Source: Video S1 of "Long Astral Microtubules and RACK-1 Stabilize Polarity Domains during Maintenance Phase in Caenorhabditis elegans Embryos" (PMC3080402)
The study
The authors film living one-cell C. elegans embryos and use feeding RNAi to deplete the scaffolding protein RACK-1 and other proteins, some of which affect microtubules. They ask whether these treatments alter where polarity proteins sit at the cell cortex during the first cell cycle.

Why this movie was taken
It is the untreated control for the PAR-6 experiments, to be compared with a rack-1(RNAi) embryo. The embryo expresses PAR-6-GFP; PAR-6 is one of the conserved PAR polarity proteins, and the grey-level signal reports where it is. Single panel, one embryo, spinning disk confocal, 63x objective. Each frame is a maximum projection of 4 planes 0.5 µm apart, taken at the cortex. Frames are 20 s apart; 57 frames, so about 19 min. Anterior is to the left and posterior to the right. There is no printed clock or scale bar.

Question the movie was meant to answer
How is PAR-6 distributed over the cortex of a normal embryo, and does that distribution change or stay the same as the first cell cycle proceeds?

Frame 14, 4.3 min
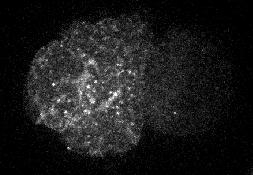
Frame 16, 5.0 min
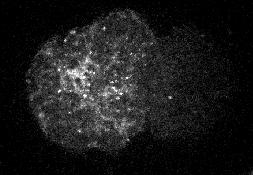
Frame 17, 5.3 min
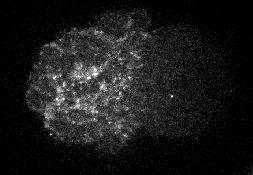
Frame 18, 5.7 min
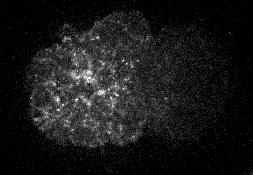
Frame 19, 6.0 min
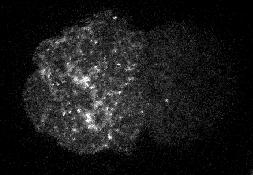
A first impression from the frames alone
PAR-6 repeatedly gathers along the same circumferential line, from establishment into AB. In the frames, PAR-6 strands or aligned clusters running across the long axis recur at nearly the same axial position: at 4.3 min, 7.0 min, as a beaded line at 8.0-9.3 min, as bars and aligned puncta at 10.0-12.7 min, as a loose strand at 13.7 min and again as a strand in AB at 18.0 min. Between 8.0 and 13.7 min the site hardly moves axially, while clusters on it turn sideways and change form. The notes treat these as separate pulses. Inference: this could be a standing zone where flows converge and actomyosin aligns around the circumference, like a weak second ring anterior to the pseudocleavage position, or a long-lived cortical site that keeps reseeding clusters. A simpler reading is that the middle of the domain lies flattest in the imaged slice or under the brightest illumination, so clusters show best there.

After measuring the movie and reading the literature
A lasting PAR-6 line across the anterior cortex
In the one untreated worm embryo filmed this way, the polarity protein PAR-6 forms a thin line across the front part of the cell that stays at nearly the same place for about five minutes; it looks like one lasting strand that slowly drifts and fades, not a special place where PAR-6 gathers again and again, and its cause was not tested.

The first reader saw PAR-6 strands returning to one axial position from establishment into the AB cell and suggested a zone of converging flow. Half of the observation holds, in the single untreated cortical PAR-6 embryo available; whether other normal embryos show it, and why it forms, could not be tested.

Between about 8 and 13 min a thin transverse line of PAR-6-GFP crosses the anterior domain at 0.25-0.30 of embryo length. Its axial peak stays within x=79-90 px in 16 of 16 frames, 25-40. It is stronger than block-shifted controls give (p=0.0015 with 4-frame blocks, 0.016 with 8). The line is narrow, beaded and drifting, and vanishes later at the same image position, so uneven illumination is a poor explanation.

The recurrence does not hold. In frames 14-24 strands belong to a changing ruffle network and their pooled position is not above chance (p=0.18-0.29). In frames 42-57 there is no preference for the site. The AB strand is seen in one frame, at 0.35 of embryo length. The 'repeats' between 8 and 13 min look like one persisting structure, with a cluster traceable from about frame 29 to 41. Two results count against a simple version: the peak jumps 9 px at frame 33, and pattern persistence rises over the whole anterior region, not only in the line.

Convergence is not supported, nor fully excluded. When the line is clearest, motion is not inward on both sides, but most intervals span zero. In frames 14-24 the forward flow nominally slows near the site and could have built the line. My reading, an inference, is a strand of clustered PAR-6 left as ruffling and flow ended. A membrane fold is the main rival; no actin, myosin or membrane marker was imaged.

No other examined movie has a fixed line here (0 of 4). The rack-1(RNAi) PAR-6 embryo has a stronger transverse band that travels along the axis. Control dynamin shows no lasting line, and mid-plane PAR-6 no narrow peak on its one readable side.

The source prints the line in Fig. 1B and the AB strand in Fig. 1D, without comment in the text read, measuring only anterior/posterior ratios; it mentions clumping for rack-1(RNAi). PAR-6 puncta, their transport by flow and reduced clustering in maintenance are known. What remains is the position and duration of a weak strand in one control embryo, a small addition.

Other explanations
1. Standing convergence zone / weak second ring (12%). For: steady axial position, transverse shape; flow compression aligns filaments at furrows (PMC5117871); in frames 14-24 nominal motion slows from -3.5 px at x=110 to -1.1 at x=72 and about +0.4 to +0.5 at x=55-65, which could have built the line, with wide intervals; in frames 24-30 motion anterior to the line is nominally toward it (+1.9 at x=55, +0.8 at x=72). Against: on the posterior side in 24-30 motion is away (+0.6 at x=92, +1.3 at x=100-110); in 30-41 it is +0.4 at x=72, -0.1 at x=92, and -0.9 (away, interval excludes zero) at x=65. Convergence below ~1 px/frame is not excluded.
2. Membrane fold or residual ruffle (20%). For: strands in frames 14-24 outline bulges/polygons; topology can mimic enrichment (PMC6679585). Against: outline is smooth from about frame 28 while the cluster persists to 40. A membrane marker is needed.
3. Optical hot spot or flattest part of slice (5%). Against: only 8-10 px wide, beaded and drifting, shifts x=79 to 90 and back in frames 26-33, absent in 44-57 at the same image position. It follows the anterior edge (r=0.62) but over only a 4 px range, so the shifted-embryo test cannot be done.
4. Site that keeps reseeding clusters (3%). Against: no preference above chance in 14-24 or 42-57.

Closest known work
Nearest: PMC3080402 (opened): same movie; Fig. 1B shows the line; rack-1 clumps are noted, the control line is not. Left as new: only its position, duration and drift in one embryo.
PMC3335856 (opened, passages): PAR-6::GFP puncta by TIRF, residence ~9 s in establishment, ~8 s in maintenance, longer in maintenance after rab-5(RNAi). Same: dynamic cortical puncta. Differs: no minutes-long transverse strand in the passages read.
PMC5563072 (opened, passages): PAR-6 clustering decreases on entering maintenance. Same: general fading. Differs: here one strand outlasts it.
PMC5117871 (opened, passages): flow compression aligns actin at mid-embryo furrows. Differs: line at 27% EL, compression not shown.
PMC10238861 (opened, passages): PAR proteins including PAR-6 are carried by flow. Same: passenger behaviour. Differs: no such strand in the passages read.
PMC6679585 (opened, passages): filopodia and folds mimic membrane enrichment; supplies the fold rival.
PMC13630317 and PMC6803361 (not opened, search abstracts only): actin bundles/ruffles in the zygote; rotational flow in compressed embryos.

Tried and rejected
Pooling frames 14-55 gives p of 0.004 or less, rejected as evidence of recurrence because the significant excess lies in frames 25-41. Frame-independent permutation rejected because clusters persist. Single-frame flow too noisy; ensemble correlation with bootstrap still leaves most intervals wide, and an earlier version without bootstrap gave similar but not identical values. S7 lower-edge trace rejected: mask missed the cortex. S3 opened but not used, since PAR-2 marks the posterior. Hot-spot test with a shifted embryo not possible. No test of whole-domain versus line-only persistence was run.

